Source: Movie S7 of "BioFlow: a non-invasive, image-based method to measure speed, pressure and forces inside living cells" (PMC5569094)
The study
The authors develop software that takes fluorescence movies of a living cell, follows the motion of the labelled material inside it, and combines this with a fluid model of the cell interior to estimate velocity, pressure and forces. Their test case is the trophozoite stage of the parasite Entamoeba histolytica (strain HM1:IMSS), which moves by amoeboid migration.

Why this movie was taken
It shows the raw input for the 3D version of the method, two consecutive 3D images of one untreated parasite. Actin is labelled with a low dose (50 nM) of fluorescent Cytochalasin D (Bodipy-TMR), shown in grey; brighter means more labelled actin. Spinning-disk confocal, 63x objective; in the paper's 3D settings, 12 planes 0.82 µm apart, about 0.66 s per stack, with no delay between stacks. Single panel: a volume rendering inside a white wire grid; the matching figure gives 2 µm grid spacing. No clock is printed. The file has 12 frames but few distinct images, so the two time points are probably repeated.

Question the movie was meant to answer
What, if anything, differs in the cell's outline and internal fluorescence between two consecutive 3D images?

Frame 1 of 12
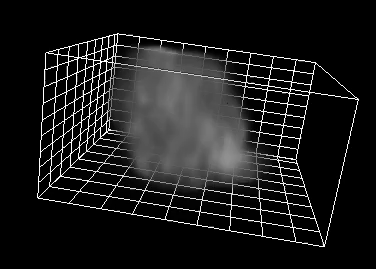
This is a single *Entamoeba histolytica* trophozoite, the motile stage of the parasite, which crawls by pushing out blebs and pseudopods. In work on this species, actomyosin contraction builds pressure gradients that drive cytoplasm into growing protrusions (PMC11302856). In blebbing generally, a lobe forms where the membrane separates from the cortex, and new actin assembles beneath it later. The fluorescent cytochalasin D marks actin, mainly by binding filament barbed ends. At high doses it blocks filament growth; the low dose here is meant to leave motility largely intact. Comparing two stacks less than a second apart tests whether labelled material moves enough to reveal internal flow, and from that, pressure and force.

At this moment the imaged part of the cell is a broad, compact body about 10 µm across. It has no large pseudopod, only a low, dim ledge beyond one lower corner, so a protrusion may already have begun there. Labelled actin is uneven: mottled patches run through the body, and the strongest accumulation lies just inside that corner. This could be thickened cortex, a contracting rear or actin rebuilding in a recent protrusion; one time point cannot say which, nor which end leads. The body ends abruptly along the upper face of the box, so the stack probably cuts through a cell that continues beyond it. Because the rendering superimposes depths, the interior haze probably mixes cortical actin with cytoplasmic signal.

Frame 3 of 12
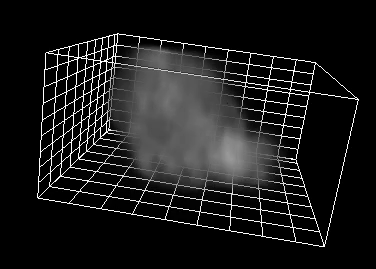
The trophozoite pushes out a local protrusion at the corner where labelled actin was concentrated. Labelled material now fills space above and beyond the earlier dim ledge, about 1–2 µm past the old margin by the grid. If this is the next stack, about 0.66 s later, the edge advanced at roughly 1.5–3 µm/s. That speed fits a pressure-driven bleb filling with cytoplasm; for comparison, flow speeds up to about 1.9 µm/s were estimated in trophozoites crawling on uncoated glass (PMC11302856). The lobe is not actin-free, though: it is dimmer than the patch but already about three-quarters as bright as the main body. Cytoplasm carrying label, or actin already assembling there, could both give this signal. The membrane is unlabelled and no detachment is visible.

On the same side of the cell, the upper flank dims and draws in by roughly 0.4–1 µm, while the margin immediately above the lobe and the far side hardly move. Cytoplasm may be shifting from that upper flank toward the protrusion, although material moving in depth could also alter the apparent edge. The bright patch shifts only slightly toward the lobe but becomes broader and fuller, at nearly the same peak brightness, and now sits at the protrusion's base. It may be old cortex left behind, or actin gathering there. This makes the earlier contracting-rear reading less likely. Interior mottling is largely kept on the far side but changes between the cell's middle and the lobe, where a streak beside the patch fades. Flow, movement in depth or actin turnover could each cause that. The cell is changing shape rather than clearly travelling.

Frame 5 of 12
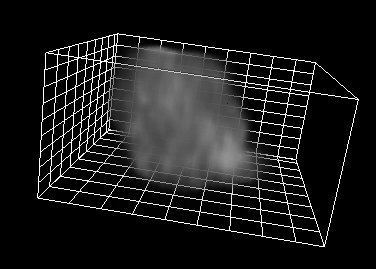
The trophozoite is back in the compact form of the opening view: the lobe is gone, the actin patch is smaller and narrower above its base, the upper flank is full again, and the interior shows its earlier streaky mottling in the same places. This is almost certainly the first stack replayed, because a real retraction would not restore outline and fine internal pattern together. It should not be read as bleb retraction, and it adds no third time point.

The return does sharpen the comparison. The flank that empties while the lobe is out lies several micrometres above the actin-rich corner; the margin directly beside the lobe stays almost fixed. That weakens the idea that the protrusion simply drags in its immediate surroundings. It fits cytoplasm shifting over several micrometres toward the lobe, probably under cortical pressure, but the cell may extend beyond the stack, so exchange with unseen material is also possible.

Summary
A crawling *E. histolytica* trophozoite is generally thought to contract its actomyosin, pressurise its cytoplasm and push out blebs and pseudopods. In the first stack (frame 1, taken as 0 s) the cell is compact, with labelled actin mottled through the body and densest just inside one lower corner; a low, dim ledge beyond it may mark a protrusion already starting. In the other (frame 3, about 0.66 s later if it is the next stack), a lobe extends roughly 1–2 µm beyond that corner. It is dimmer than the patch but already about three-quarters as bright as the body. The actin patch stays at the lobe's base and grows broader and fuller at nearly unchanged peak brightness. The upper flank on the same side draws in by roughly 0.4–1 µm, while the margin just above the lobe and the far side barely move. The cell has therefore changed shape locally, without clear evidence of whole-cell travel. Cytoplasm pushed into a bleb is the likeliest explanation, but pressure, flow and membrane detachment are not directly visible. Frame 5 restores the first pattern and is a replay, not retraction; the two images simply alternate to the end of the file.

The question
Yes, both outline and internal fluorescence differ. Comparing frames 1 and 3, the cell gains a lobe at the actin-rich corner and loses fullness on the upper flank of that side; the far side is nearly unchanged. Inside, the corner patch enlarges, a neighbouring streak and the upper flank fade, and the pattern changes most between the cell's middle and the lobe, while the far side largely keeps its mottling. Frame 5 matches frame 1, so these differences belong to two repeated images. The movie answers clearly that the cell changed, but only partly what moved: the rendering merges depths, the membrane is unlabelled, the stack probably cuts off the upper part of the cell, and two time points cannot separate flow from actin turnover. The order and 0.66 s interval come from the background, so the edge speed of roughly 1.5–3 µm/s is approximate.

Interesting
First, the bright actin patch stays at the base of the lobe (frame 3), while the lobe itself already carries label. In the companion 2D movie of a parasite labelled the same way (Movie S4), one new bulge appears at about half the body's brightness and fills to nearly equal it over several frames, so a partly bright lobe does not argue against a bleb. The patch could be old cortex left behind as membrane detaches, or newly gathered actin. I am moderately confident in the pattern, less in the cause. Imaging a membrane dye with an independent actin reporter at faster rates would distinguish them.

Second, the margin that draws in lies several micrometres from the lobe, not directly beside it. Cytoplasm may be drawn from that flank across the cell, or part of the body may have moved in depth or outside the stack. Confidence is low to moderate; volume measurements over a deeper stack with a cytoplasmic dye, with and without myosin inhibition, would test it.

Third, the streak between the body and the patch, and the bright area at the upper edge, fade while the patch enlarges. Uniform bleaching cannot explain this; flow, turnover or movement in depth could, and at the upper edge material may simply leave the imaged volume. Confidence is low. Tracking inert particles alongside photobleaching recovery of labelled actin would separate transport from turnover.

